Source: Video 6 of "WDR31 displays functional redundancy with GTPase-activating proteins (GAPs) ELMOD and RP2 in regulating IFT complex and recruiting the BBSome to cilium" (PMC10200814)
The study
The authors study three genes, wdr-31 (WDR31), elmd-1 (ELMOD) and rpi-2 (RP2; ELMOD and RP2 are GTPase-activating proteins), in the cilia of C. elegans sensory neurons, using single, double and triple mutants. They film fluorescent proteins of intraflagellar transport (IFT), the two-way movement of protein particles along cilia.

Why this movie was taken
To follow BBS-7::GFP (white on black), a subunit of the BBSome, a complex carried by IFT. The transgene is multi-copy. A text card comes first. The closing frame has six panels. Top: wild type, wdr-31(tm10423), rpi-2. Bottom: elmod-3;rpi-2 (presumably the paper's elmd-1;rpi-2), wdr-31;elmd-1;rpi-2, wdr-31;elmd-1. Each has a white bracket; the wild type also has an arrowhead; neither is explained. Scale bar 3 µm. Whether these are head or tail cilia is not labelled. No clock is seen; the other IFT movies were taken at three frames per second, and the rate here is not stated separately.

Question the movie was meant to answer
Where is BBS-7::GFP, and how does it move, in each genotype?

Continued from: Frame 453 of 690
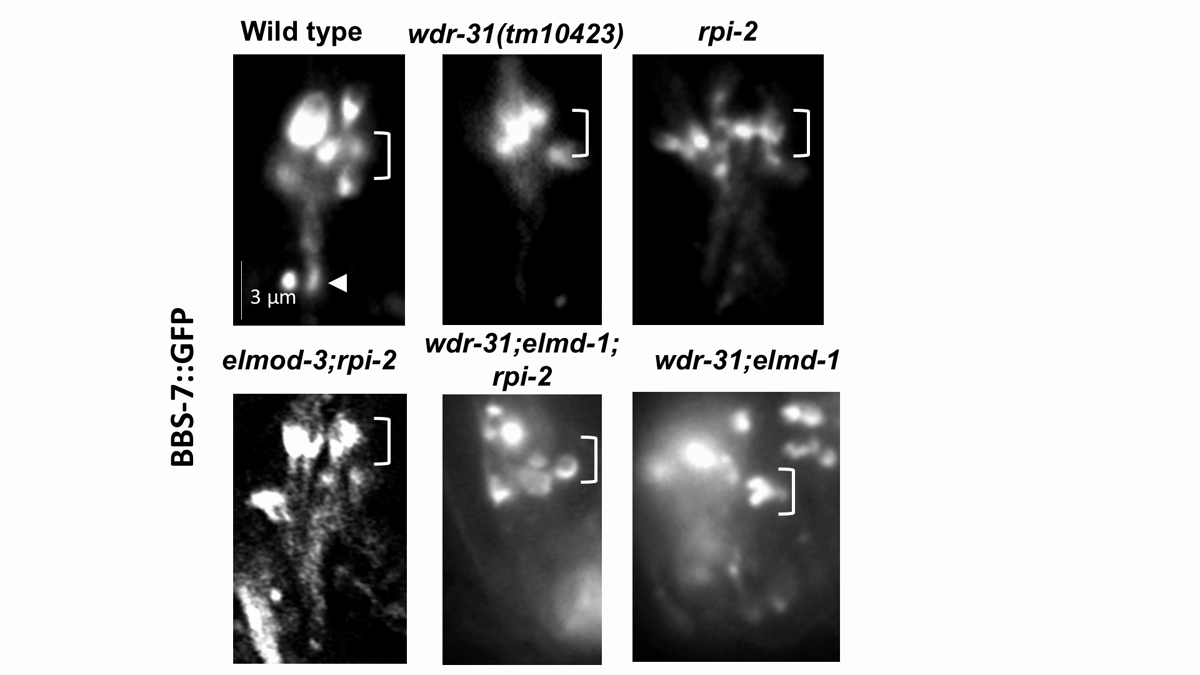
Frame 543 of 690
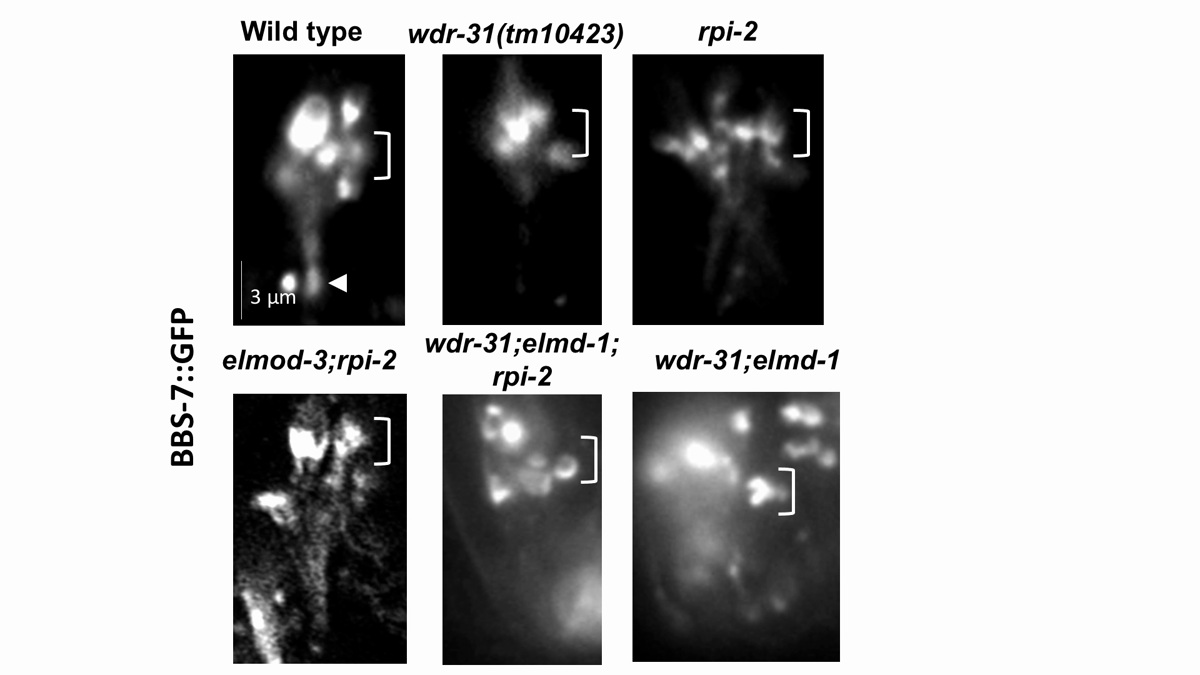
BBSomes keep leaving the base in wild type: successive patches run outward along the shaft, one over about frames 475–505 and another from about frame 519, each feeding the enrichment beside the arrowhead. The streak there narrows, lengthens and compacts as they arrive. In rpi-2, too, a patch sets out along one shaft at about frame 519, so RP2 is not needed to launch BBS-7 on outward trains.

In wdr-31, the distal thread is reduced to faint, changing patches beyond a pool that is fading too. Outward runs are still just detectable up to about frame 500. After that most of the shaft is too dim to register in the displayed range, so bleaching explains the sparse look without any loss of trains.

In elmd-1;rpi-2, pools, shaft and the bright neighbouring tissue fade gradually together, repeating the first pass of its clip; the right-hand pool's apparent break-up is probably part of that fading. The triple mutant's ring-like pools and the wdr-31;elmd-1 pools and distal spots stay in place, with no visible BBS-7 travelling away from them.

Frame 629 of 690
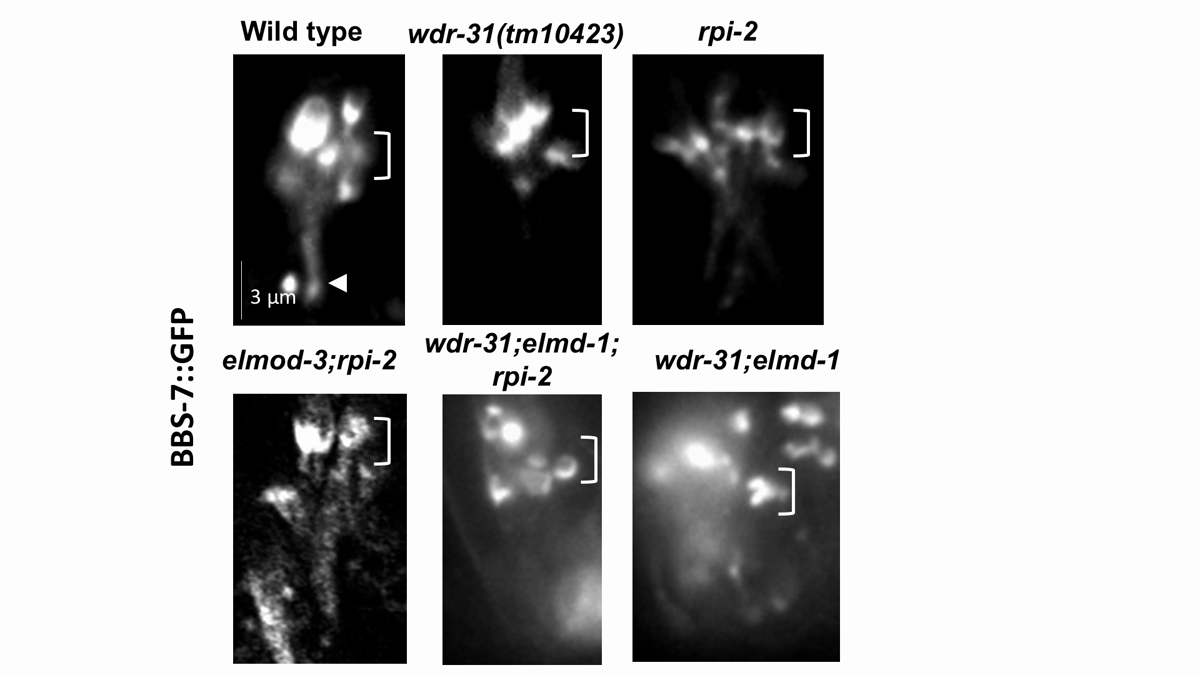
An outward train is plain in rpi-2: from about frame 587 a bright BBS-7 patch slides along one shaft and reaches its distal part by about frame 620, at about 1 µm/s if three images were taken per second. BBSomes thus still ride IFT without RP2. Wild type shows the same direction: patches run outward until about frame 605, and the enrichment then compacts at the far end. The wild-type pools and neighbouring spot keep their brightness but continue their slow common drift, which adds to the streak's tipward shift.

In wdr-31, the faint distal patches fade first. Over about frames 601–629 the base pool then sharpens and changes outline, a spot appears just beyond it, and an isolated distal spot disappears. BBSomes probably did not rush back to the base: so many parallel changes, including outside the shaft and spread over several images, fit a gradual focus change. The missing thread is therefore not evidence of failed IFT.

The elmd-1;rpi-2 pools and shaft shift together by about 0.5 µm, which is worm drift, but the shaft keeps its BBS-7. The triple mutant's ring-like pools and the wdr-31;elmd-1 spots still show no travelling BBS-7, consistent with retention or stalling but not proof of it.

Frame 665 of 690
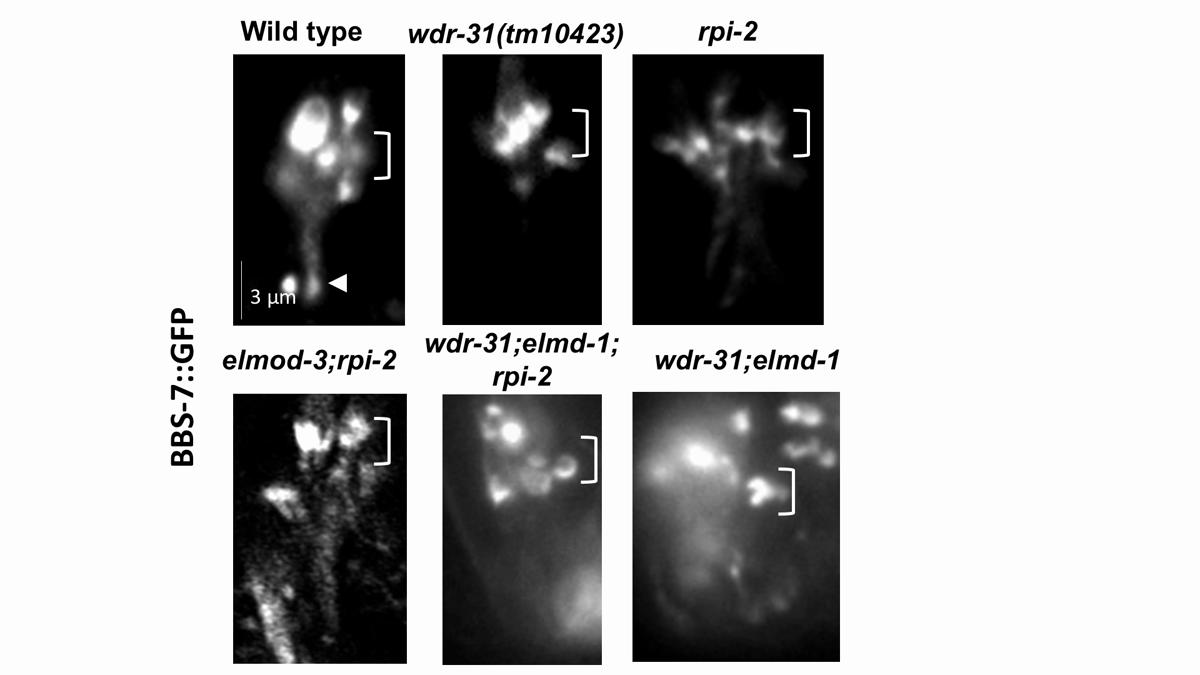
BBS-7 keeps its overall distribution in all six genotypes. In wild type, the patch beside the arrowhead alternates slightly between a compact spot and a short baseward streak while the pools stay bright. That would fit continued IFT exchange, but each change here is barely larger than the flicker.

In wdr-31, the altered pool outline and the spot just beyond it persist, with only faint specks farther out. The lasting change fits the focus change suggested earlier better than BBSomes rushing back to the base, and nearly all of the shaft is now too dim to register, so traffic there can no longer be judged. The rpi-2 shafts keep their BBS-7, and elmd-1;rpi-2 still has shaft signal despite its grain.

The triple mutant's rounded pools and the wdr-31;elmd-1 spots stay put, with no BBS-7 seen travelling from them. This persistence favours a shared role for these genes in moving BBSomes beyond the base, but haze, focus and possible cilium shortening leave retention unproven.

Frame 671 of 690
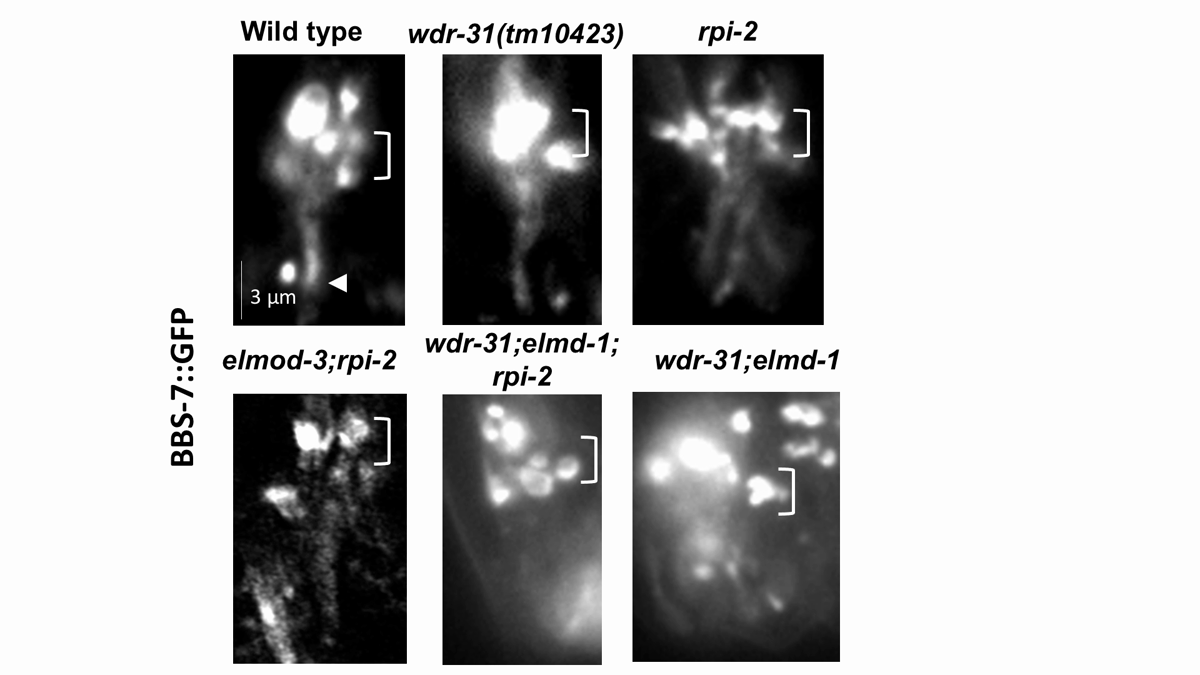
The simultaneous brightening is not BBSomes surging into cilia: five clips, all but elmd-1;rpi-2, have started again from their first images. Pools, shafts and haze return together to their opening brightness and position, with no front leaving the base. The wild-type streak's move baseward of the arrowhead is likewise the slow drift of the worm being reset, not transport.

The reset separates bleaching from biology. In wdr-31, BBS-7 again lines a shaft from the pool to the distal segment, so its fading thread and final dark shaft came from bleaching and focus, not from trains running out. The rpi-2 shafts also reappear in a broad bundle, confirming that neither single loss blocks BBSome entry.

The triple mutant's pools look fuller and rounder when unbleached, yet no comparable shaft appears beside the faint side line. In wdr-31;elmd-1, the distal spots become clearer, with short streaks and a faint curved process, so some BBS-7 probably lies beyond the bases. Reduced entry, shorter cilia and focus remain possible explanations for the triple mutant.

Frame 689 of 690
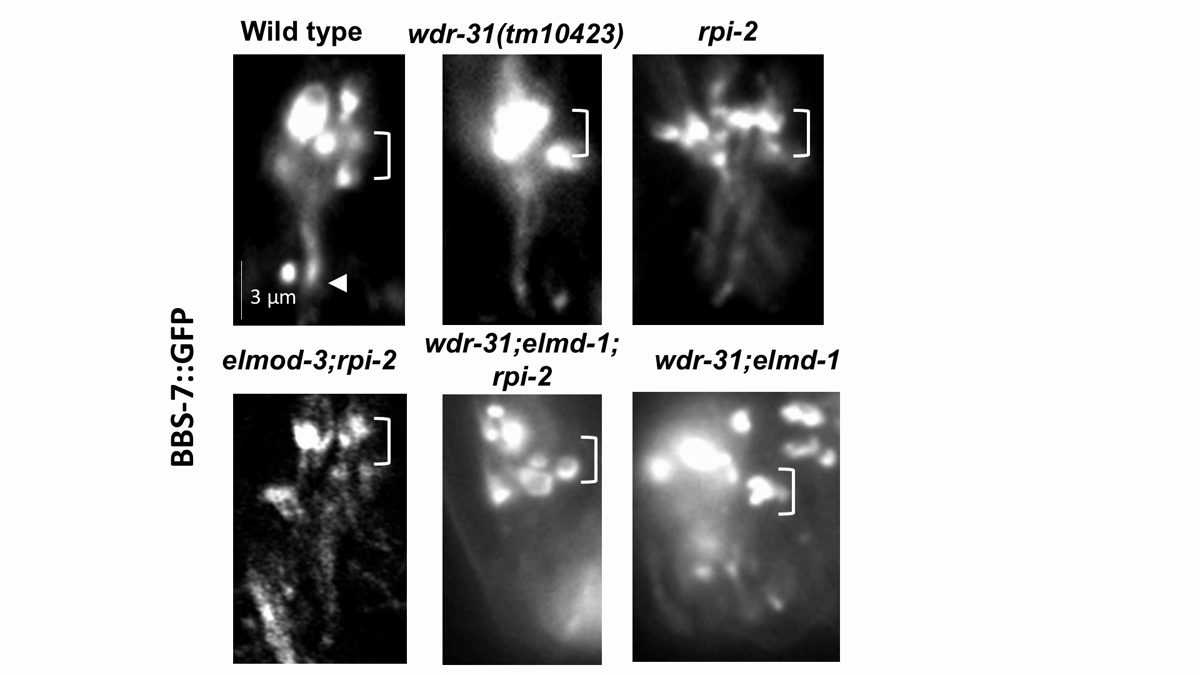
No new moment of the cilia is seen here: these views repeat the opening of five clips and a middle stretch of the elmd-1;rpi-2 clip. In wdr-31 the distal enrichment again shifts and narrows toward the far end, in keeping with outward IFT, but it is the same event as at the start. The rpi-2 and wild-type shafts stay loaded. The triple mutant's rounded pools stay fixed, with no BBS-7 travelling from them, and the wdr-31;elmd-1 distal spots also stay put.

Overall, losing WDR31 or RP2 alone leaves BBS-7 in cilia and visibly moving outward on trains; wild type also shows a clear return run. The elmd-1;rpi-2 double keeps a loaded shaft with tentative outward movement. Losing all three genes leaves BBS-7 visible mainly near the bases, and moving patches one-tenth as strong as the wild-type ones should still have shown through the haze in the clear area beyond them. In the study's OSM-6 movie, triple-mutant cilia are about as long as wild-type ones, roughly 8 µm, and still fill with IFT-B, so shortening alone is a poor explanation. That fits overlapping roles in BBSome recruitment or entry, although focus, display contrast and single examples keep this provisional.

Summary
In C. elegans ciliated neurons, the BBSome collects at the ciliary base and, as known from other work, rides IFT trains: kinesins carry it out and dynein-2 returns it. No clock is shown, so times are frame numbers; each acquired image is held for about six of them. After the title card, BBS-7::GFP forms bright pools, probably bases and dendrite ends, in all six genotypes (from frame 65).

In wild type, BBS-7 patches run outward along the shaft and compact at the tip (frames 107–171, 475–505, 519–605), and a large load returns to the base (about 307–355). Outward patches also run in wdr-31 (107–137, 211–253) and rpi-2 (131–161, 331–355, 375–399, 519–555, 587–620). The elmd-1;rpi-2 shaft is loaded and may carry slow outward patches. The triple mutant keeps rounded, partly ring-like pools but never shows a clear shaft, only a faint static side line. In wdr-31;elmd-1, distal spots and short streaks stay in place.

The elmd-1;rpi-2 clip restarts at frame 429 and the other five at 671, so the last frames repeat the opening. The rpi-2 jump at 447 is one brighter image. All panels fade slowly through bleaching, and wdr-31 changes focus at about 601–629. None of these is transport.

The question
The movie answers much of this. Location: BBS-7 is at the presumed bases in every genotype and lines shafts in wild type, wdr-31, rpi-2 and elmd-1;rpi-2. In wdr-31;elmd-1 it appears farther out mainly as spots, and in the triple mutant it stays mostly near the bases. This fits a shared role in BBSome recruitment or entry. Triple-mutant cilia in the study's OSM-6 movie are about wild-type length and hold IFT-B, so short cilia alone are unlikely to explain it, but focus, haze and unequal contrast could contribute.

Movement: at three images per second, the rate of the other IFT movies, patches in wild type, wdr-31 and rpi-2 move at about 0.9–1.3 µm/s, near published IFT rates (PMC5145144). Losing WDR31 or RP2 alone does not stop outward BBSome transport. Return runs are clear only in wild type; in the single mutants they may be too faint. No travelling BBS-7 was found in the triple mutant or in wdr-31;elmd-1. Movement one-tenth as strong as wild type's should have been detectable in the triple mutant, and at one-fifth in wdr-31;elmd-1, so any remaining traffic is weaker, or lies outside the focal plane. One clip per genotype does not allow speeds or frequencies to be compared.

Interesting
1. Some triple-mutant pools are ring-like and persist throughout the clip (frames 65–665). BBS-7 may coat the membrane of swollen ciliary bases or vesicles. I am fairly confident of the shape, but not of its cause. Test: co-label periciliary membrane and transition zone, use electron microscopy, and repeat with single-copy BBS-7::GFP to exclude overexpression.

2. The distal spots in wdr-31;elmd-1 hold their places, unlike the moving wild-type patches. They could be stalled BBSomes, or other cilia seen partly end-on. The study's OSM-6 movie also shows bright distal accumulations in this double mutant, which favours stalling, but confidence stays low to moderate. Test: two-colour imaging with an IFT-B marker, and FRAP of the spots; stalled BBSomes should recover slowly.

3. elmd-1;rpi-2 keeps a shaft signal (clearest at frames 65 and 429) that the triple mutant lacks. WDR31 may therefore sustain BBSome loading when both GAPs are missing. Confidence is low to moderate, because one clip is shown per genotype and contrast differs. Test: restore WDR31 in the triple mutant, then measure the shaft-to-base BBS-7 ratio and train frequency under matched imaging in many worms.

